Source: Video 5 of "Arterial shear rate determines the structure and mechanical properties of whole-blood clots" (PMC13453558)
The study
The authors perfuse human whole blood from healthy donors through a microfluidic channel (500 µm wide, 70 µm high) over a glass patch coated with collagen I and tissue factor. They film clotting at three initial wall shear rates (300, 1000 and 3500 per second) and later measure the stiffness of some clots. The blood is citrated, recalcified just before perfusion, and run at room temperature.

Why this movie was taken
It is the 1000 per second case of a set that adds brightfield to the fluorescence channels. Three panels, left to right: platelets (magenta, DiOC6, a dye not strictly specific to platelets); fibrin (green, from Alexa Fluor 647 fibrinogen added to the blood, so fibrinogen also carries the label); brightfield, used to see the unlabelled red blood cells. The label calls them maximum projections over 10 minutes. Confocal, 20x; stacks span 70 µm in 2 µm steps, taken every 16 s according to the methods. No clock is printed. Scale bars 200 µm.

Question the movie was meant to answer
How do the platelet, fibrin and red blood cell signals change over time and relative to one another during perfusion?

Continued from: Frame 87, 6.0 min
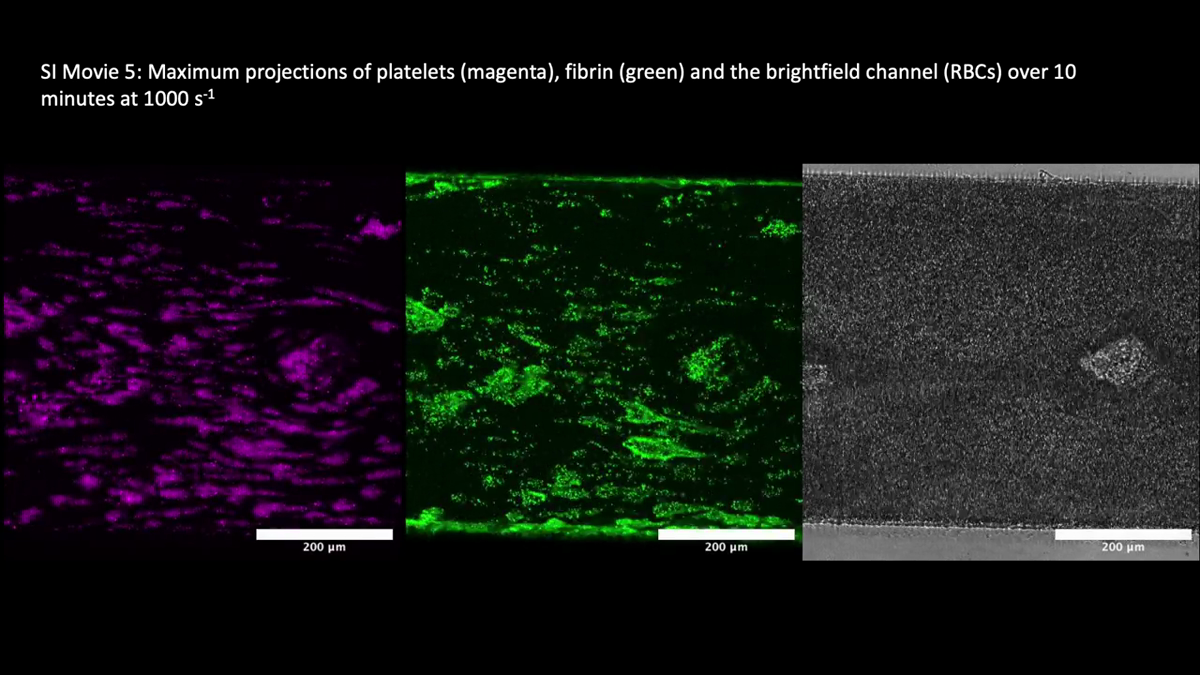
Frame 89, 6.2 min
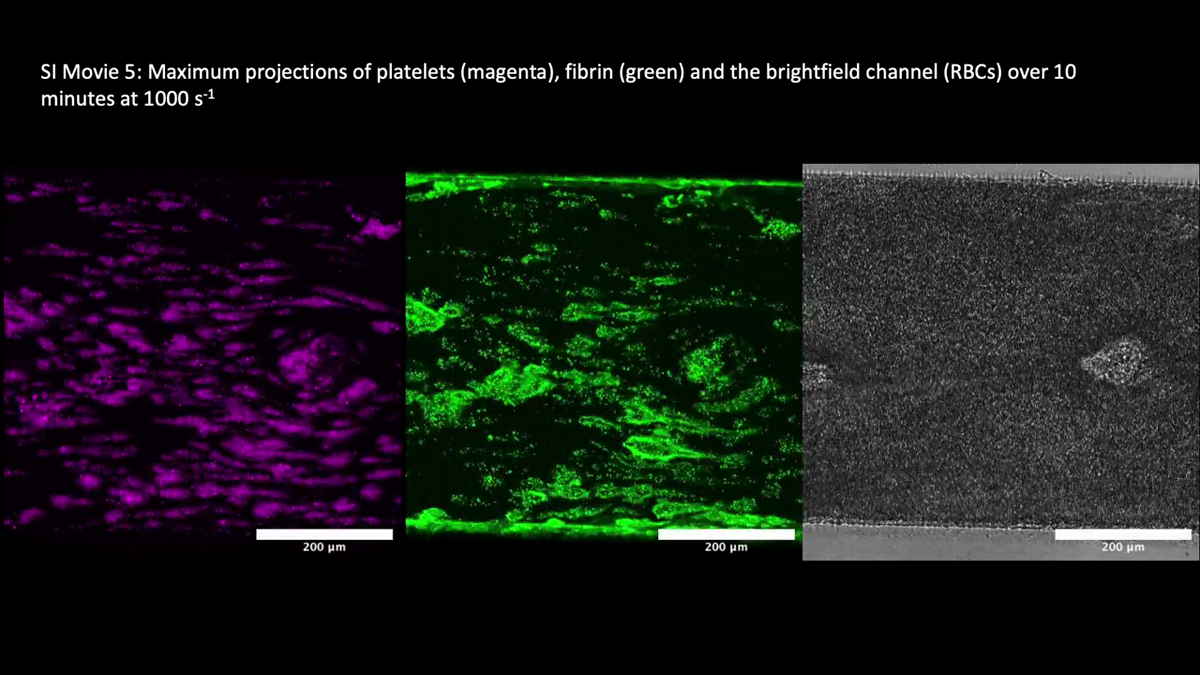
Fibrin formation is now spreading to many smaller platelet deposits at once, which I said would favour a wider build-up of thrombin. Within one stack step, several deposits that were only punctate between the upper wall and the central aggregate acquire continuous label and bright edges, as do others near the lower wall. Platelet recruitment has not stopped: coverage rises from about 31% to 38%, while label area grows from about 16% to 26%. The two processes are therefore advancing together, with fibrin the faster, and thrombin may be driving both by activating arriving platelets. Thrombin washed from upstream deposits, or many sites crossing a polymerisation threshold together, could also contribute.

The tails lengthen in the same direction, and the most intense deposit keeps its bright rim and dimmer core, consistent with fibrin growing where plasma supplies fibrinogen and extending into the wake.

The central aggregate stays mostly granular while smaller neighbours fill in, so deposit size alone does not set where fibrin forms, as I had suggested. In brightfield it gains a faint textured trail, possibly fibrin or a few held cells, but most red cells still show no clear trapping.

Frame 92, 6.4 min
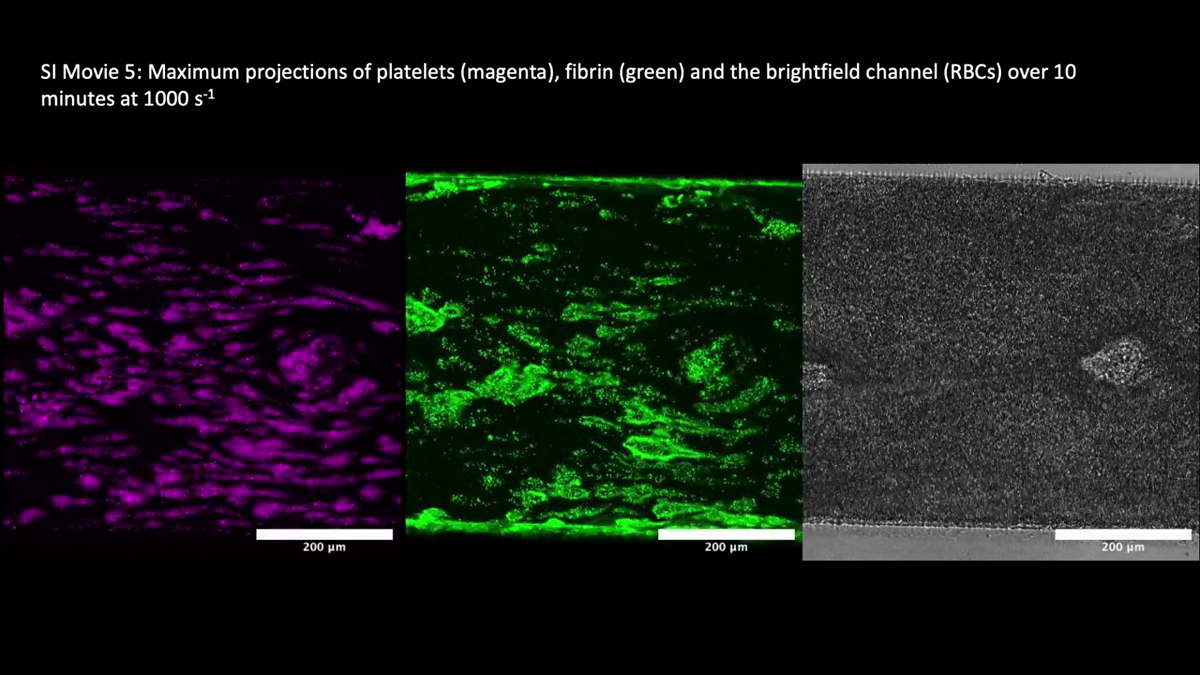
The clot does not visibly change over this interval: platelet strands, filled fibrin(ogen) patches, tails and wall bands keep their outlines and brightness. The fine red cell texture is also unchanged, so this is probably still the 6.2 min acquisition. The stillness therefore gives no evidence that thrombin generation or fibrin growth has slowed.

The held view does refine one earlier inference. A maximum projection keeps the brightest signal at any height, so a complete, equally dense fibrin shell over the most intense deposit should brighten its middle as well as its rim. Its dimmer middle suggests that fibrin is denser along its flanks and wake than over its top, possibly because shear is higher there and carries away thrombin and fibrin monomer. Light lost in the overlying blood or the aggregate could contribute. Probable fibrin still leads the recent growth, without clear red cell trapping.

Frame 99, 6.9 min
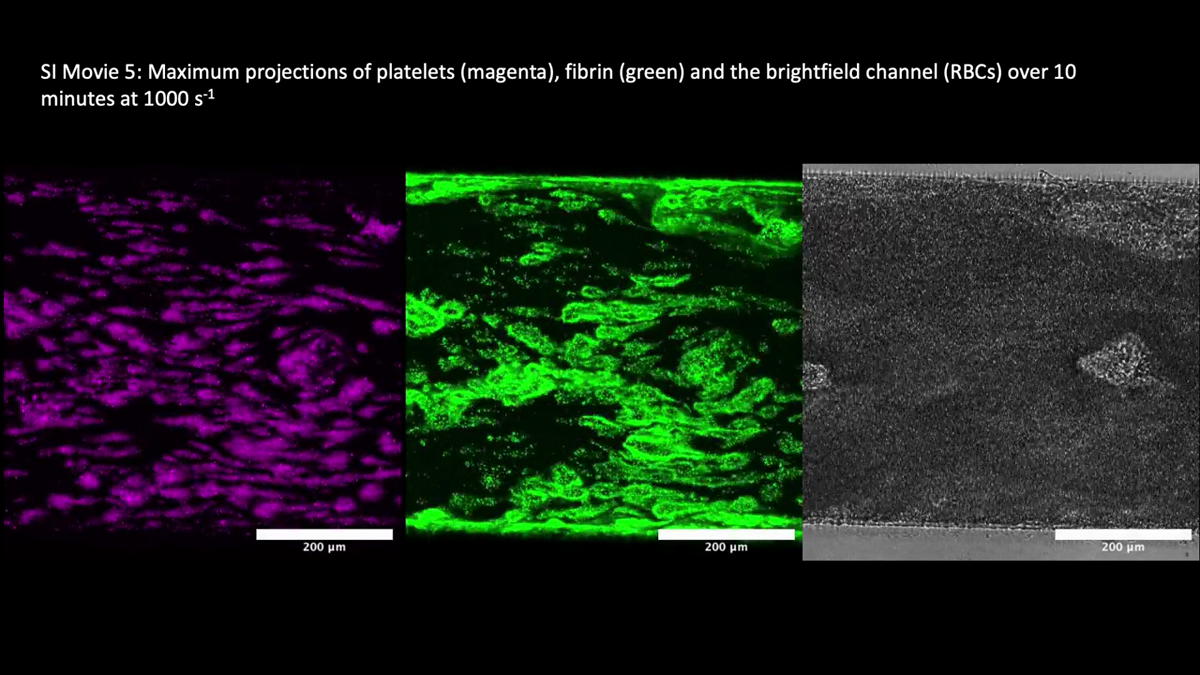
Red cells are probably being trapped for the first time, as fibrin closes off a pocket of blood beside the upper wall. Fibrin(ogen) label first thickens around the wall deposits there, and by 6.9 min a broad, blunt-fronted sheet joins them to the wall and widens downstream. Brightfield shows a matching wedge of coarse, cell-sized texture, as expected if red cells have stopped while their neighbours keep flowing. Platelet signal there rises only slightly and the older deposits stay in place inside the wedge, so clotting of slowed blood around them fits better than a platelet-rich embolus lodging, though a fibrin–red cell fragment could have arrived between stacks.

Elsewhere, fibrin label keeps filling small deposits and merging neighbours, and the central aggregate, which had lagged, is now filling in too. Platelet growth is meanwhile slowing sharply: coverage reaches about 45% at 6.5 min but only 47% at 6.9 min, while label area climbs from about 26% to 50% and overtakes it. This favours rising thrombin as the driver of the later gain. The apparent order is platelets, then fibrin, then local red cell retention.

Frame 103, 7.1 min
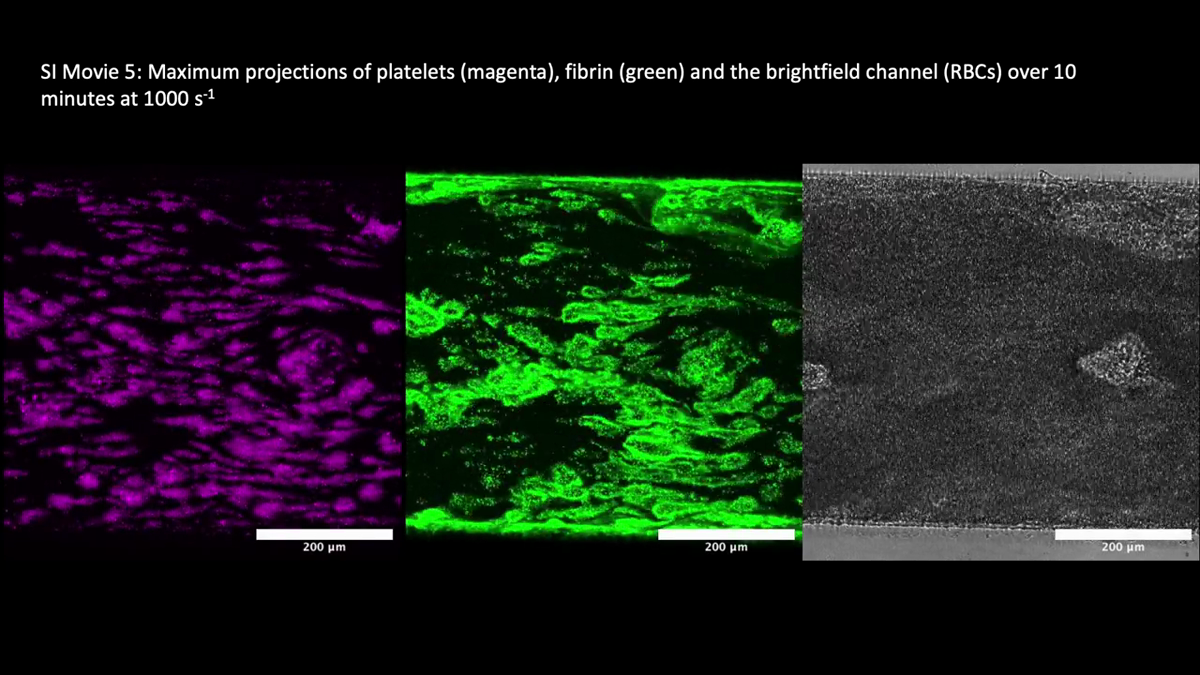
The clot shows no visible change: the platelet strands, filled fibrin(ogen) deposits, wall bands and the sheet beside the upper wall keep their outlines and brightness. The fine texture of the freely flowing red cells is also unchanged, so this is probably still the 6.9 min acquisition. The stillness does not show that fibrin growth has paused or that the new wedge is withstanding shear.

It also leaves red cell trapping in the wedge untested. The coarse texture there fits stationary red cells, but a fibrin network could scatter light similarly, and the platelet-rich central aggregate looks coarse too. If red cells are held, the wedge's pattern should persist into the next stack while the texture of the neighbouring blood reshuffles. Until then, the order of platelets, then probable fibrin, then local red cell retention remains provisional in its last step.

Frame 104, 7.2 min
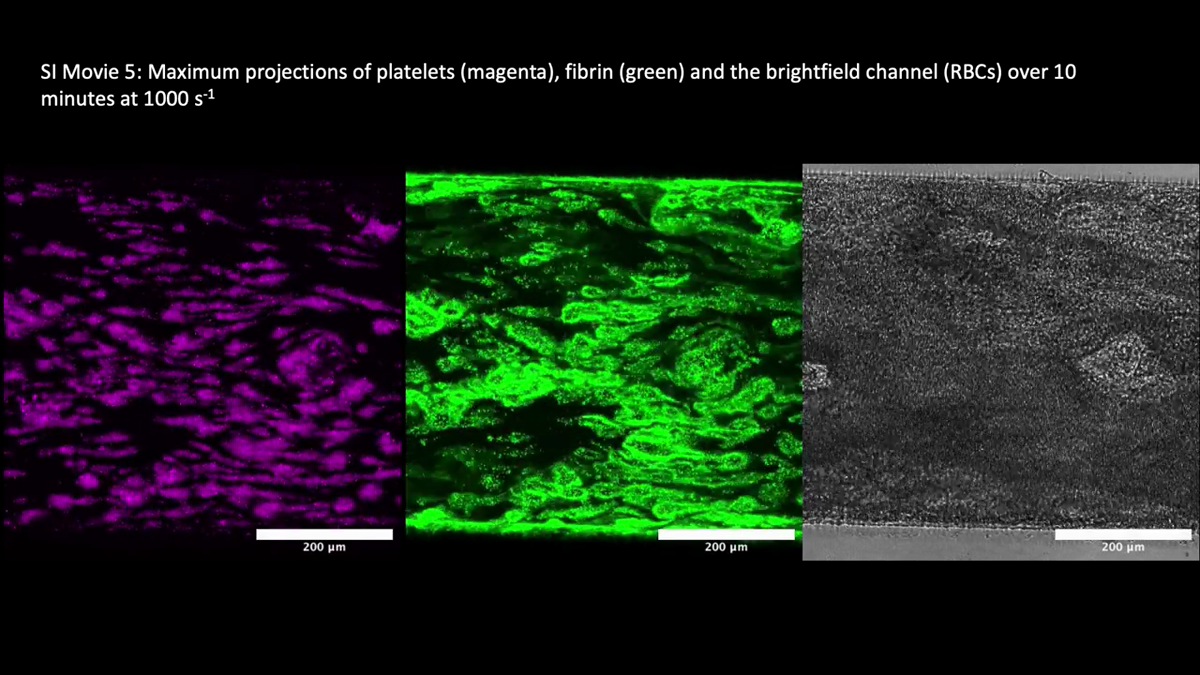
Clotting is spreading from the surface deposits into the blood between them, and red cell retention now probably extends well beyond the wedge. In one step, a dim fibrin(ogen) haze with streaks along the channel axis fills many formerly dark gaps, mainly toward the upper wall and around the central aggregate. Brightfield turns coarse and patchy across much of that same side and along the lower wall. A smoother tract persists between the central aggregate and the lower wall, near the largest remaining fibrin-poor gap, and probably marks blood still flowing. Platelet signal hardly changes, so thrombin and fibrin, rather than platelet recruitment, probably drive this step.

My persistence test is inconclusive: the fibrin sheet's blunt front stays, but its downstream edge is reshaped and the wedge's brightfield outline blurs into newly coarse surroundings. Slower flow alone could make red cells easier to resolve without fibrin holding them, so the next stack should show whether this texture stays put.

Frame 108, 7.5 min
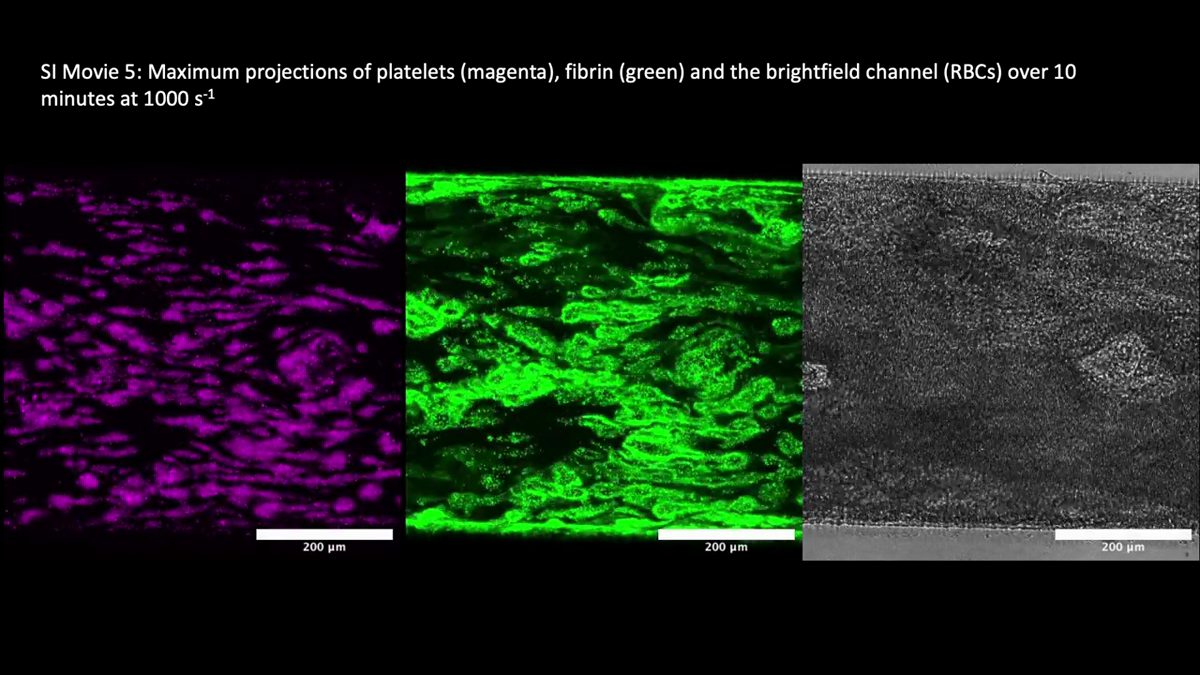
The clot does not visibly change over this interval. The platelet deposits, fibrin(ogen) patches, haze and wall bands stay as they were, and so does the fine red cell texture in the smoother tract where I inferred continued flow. Either the 7.2 min acquisition is still being shown, which is likelier, or all the blood has stopped. The persistence test for red cell trapping therefore remains unanswered, and nothing here shows that fibrin growth has slowed.

The held view does sharpen one spatial link: the largest fibrin-poor gap, between the central aggregate's level and the lower wall, is also nearly free of platelets. That fits thrombin being made on, or retained by, platelet deposits, although sparse collagen and tissue factor there could explain both absences. The platelet-poor wall bands show that platelets are not needed everywhere. My claim that clotting had spread into the blood was too firm: a projection cannot give the dim haze's height, and some may be soluble fibrinogen.

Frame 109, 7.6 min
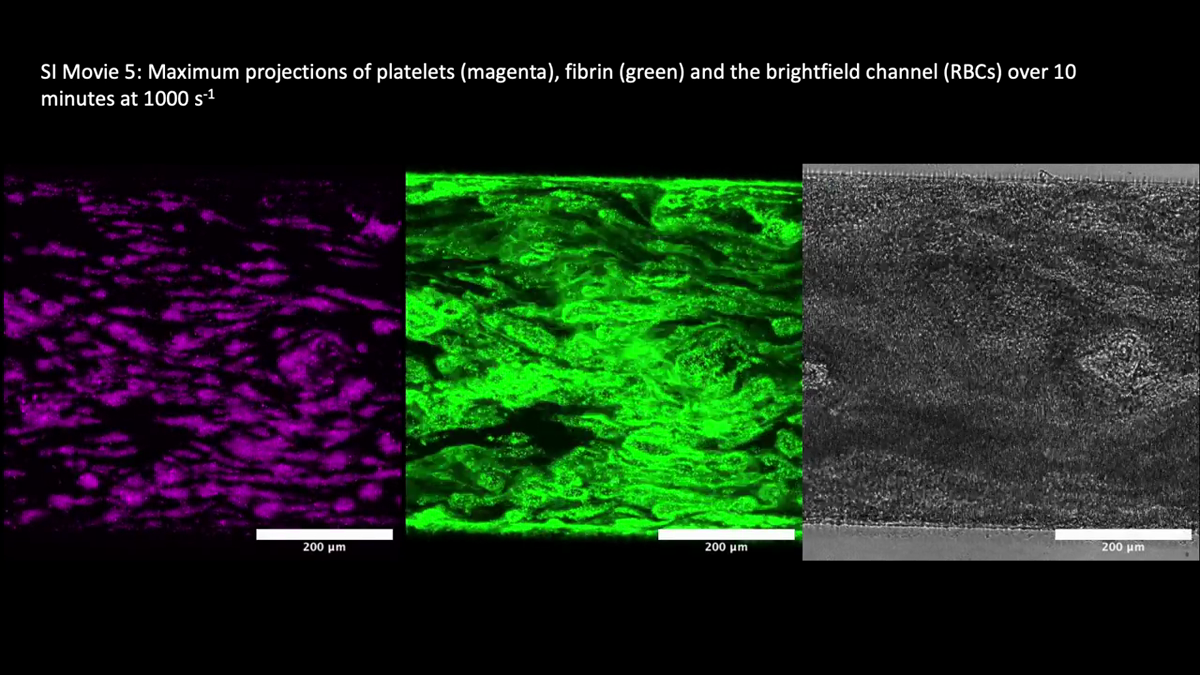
Fibrin is now bridging the platelet deposits into a nearly continuous network across the patch, so clotting is no longer limited to individual aggregates. In one step, smooth, streaked label fills most remaining gaps, with two dense new patches close to the central aggregate and fine, fibre-like strands between deposits. Platelet signal hardly changes, which again points to thrombin-driven polymerisation. The largest platelet-poor gap narrows but its core stays dark. Soluble fibrinogen should light that core too, so most of the haze is probably fibrin, and my caution about soluble label now carries less weight.

Brightfield has reshuffled, so the 7.5 min view was indeed held and the blood had not all stopped. The coarse patches did not stay put; they became wavy bands along the channel axis, with a smoother tract still running past the gap. This weakens firm red cell trapping at 7.2 min and fits slowed, channelled flow through growing fibrin, though some cells may be held within the bands.

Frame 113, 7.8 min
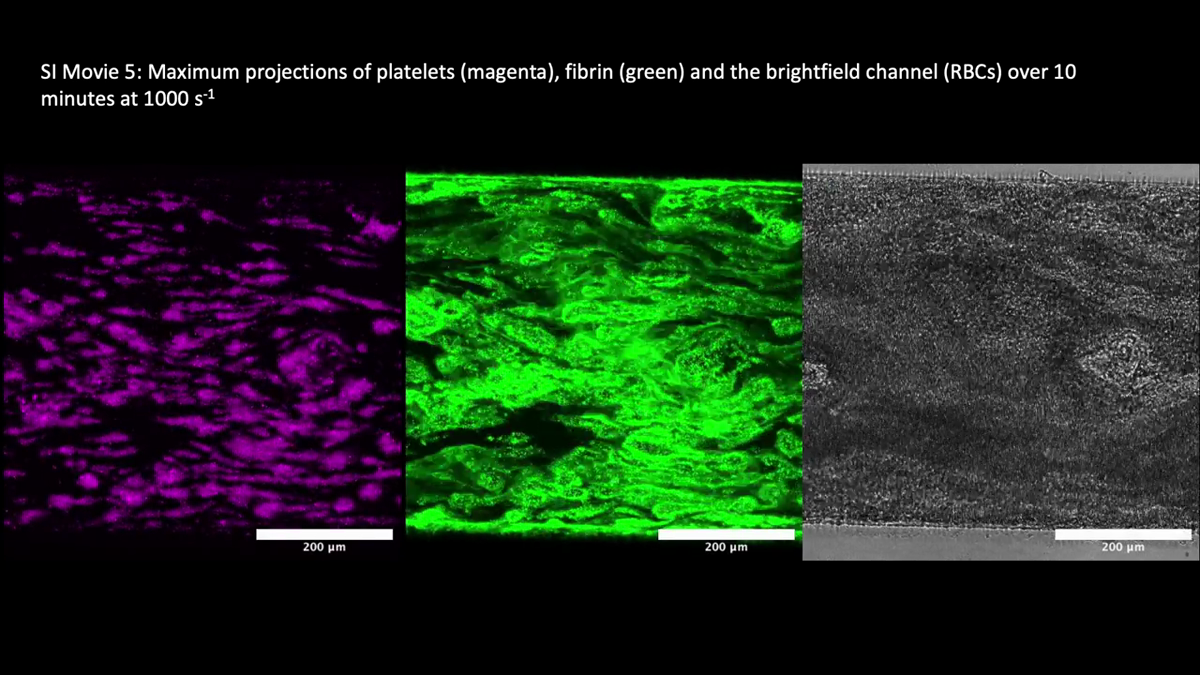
The clot shows no visible change. Platelet strands, the fibrin(ogen) network, the dark platelet-poor gap and the wavy red cell bands all keep their outlines. The fine texture in the smoother tract, where I inferred flowing blood, is unchanged too, so this is probably still the 7.6 min acquisition. It therefore cannot show whether fibrin growth has slowed, whether flow has stopped or whether the bands hold red cells.

The held view does qualify my last note. Fibrin growing at different heights would look joined in a maximum projection, so "nearly continuous network" describes coverage of the patch rather than proven bridges between deposits. The label is also close to uniform brightness over the densest areas, so fibrin could go on thickening there unseen. Further growth would show best in the remaining gap and among the dimmer streaks toward the upper wall. Platelets, then probable fibrin, remains the supported order, with red cell retention unproven.

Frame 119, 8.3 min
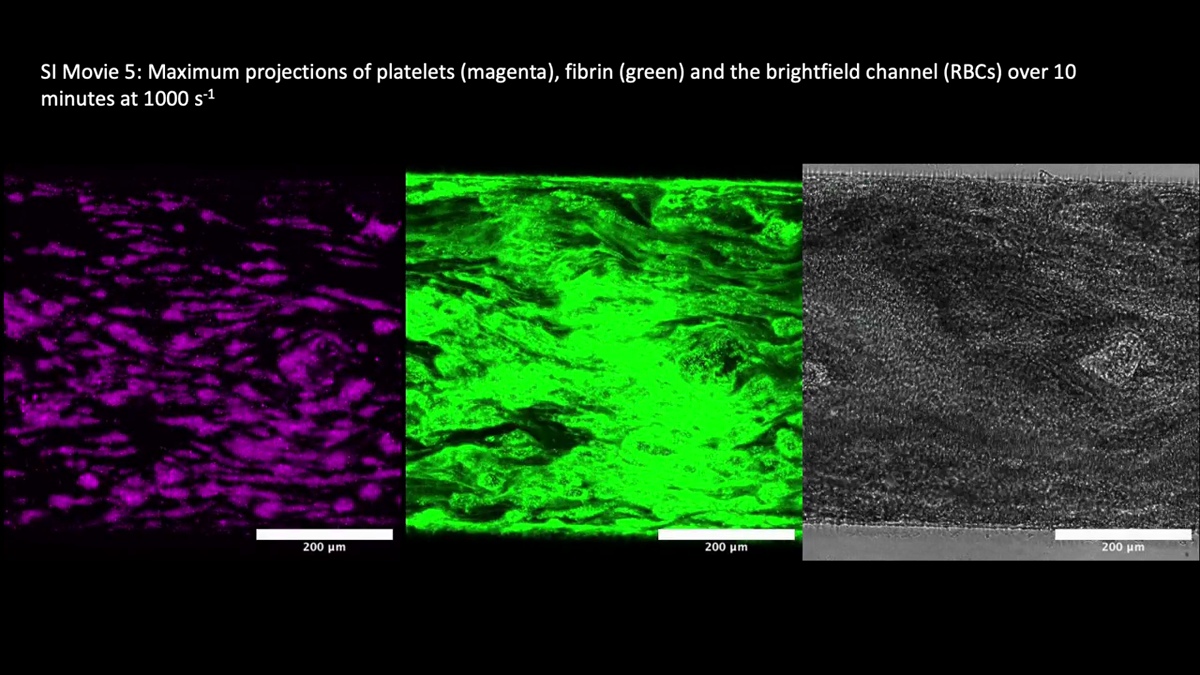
Fibrin is now massing into one broad clot across the middle of the patch, while platelet signal stays unchanged. The largest gain comes by 7.9 min, when deposits from the upper half of the channel down to the lower side merge beside the central aggregate; later gains are smaller, partly because the label has reached the display's ceiling. Thrombin held within existing fibrin, where flow removes it poorly, probably drives this growth. The dense areas still had room to brighten, and they changed more than the gap, which fibrin strands only begin to cross by 8.3 min.

Between the central aggregate and the upper wall, by contrast, fibrin haze thins along a few oblique lanes by 8.3 min. In brightfield, a bright edge trails from the aggregate at 7.9 and 8.0 min, then disappears, and oblique dark bands develop nearby. Diverted blood is probably reshaping or stripping loose fibrin there, although light absorption could contribute.

Red cells are probably starting to be held in places. In parts of the upper channel and beside the lower wall, the fine brightfield pattern now partly stays put from one stack to the next, which it did not do while blood flowed freely. Static fibrin scattering light could contribute. The tract beside the fibrin-poor gap has reshuffled by 8.3 min, so some blood probably still flows.

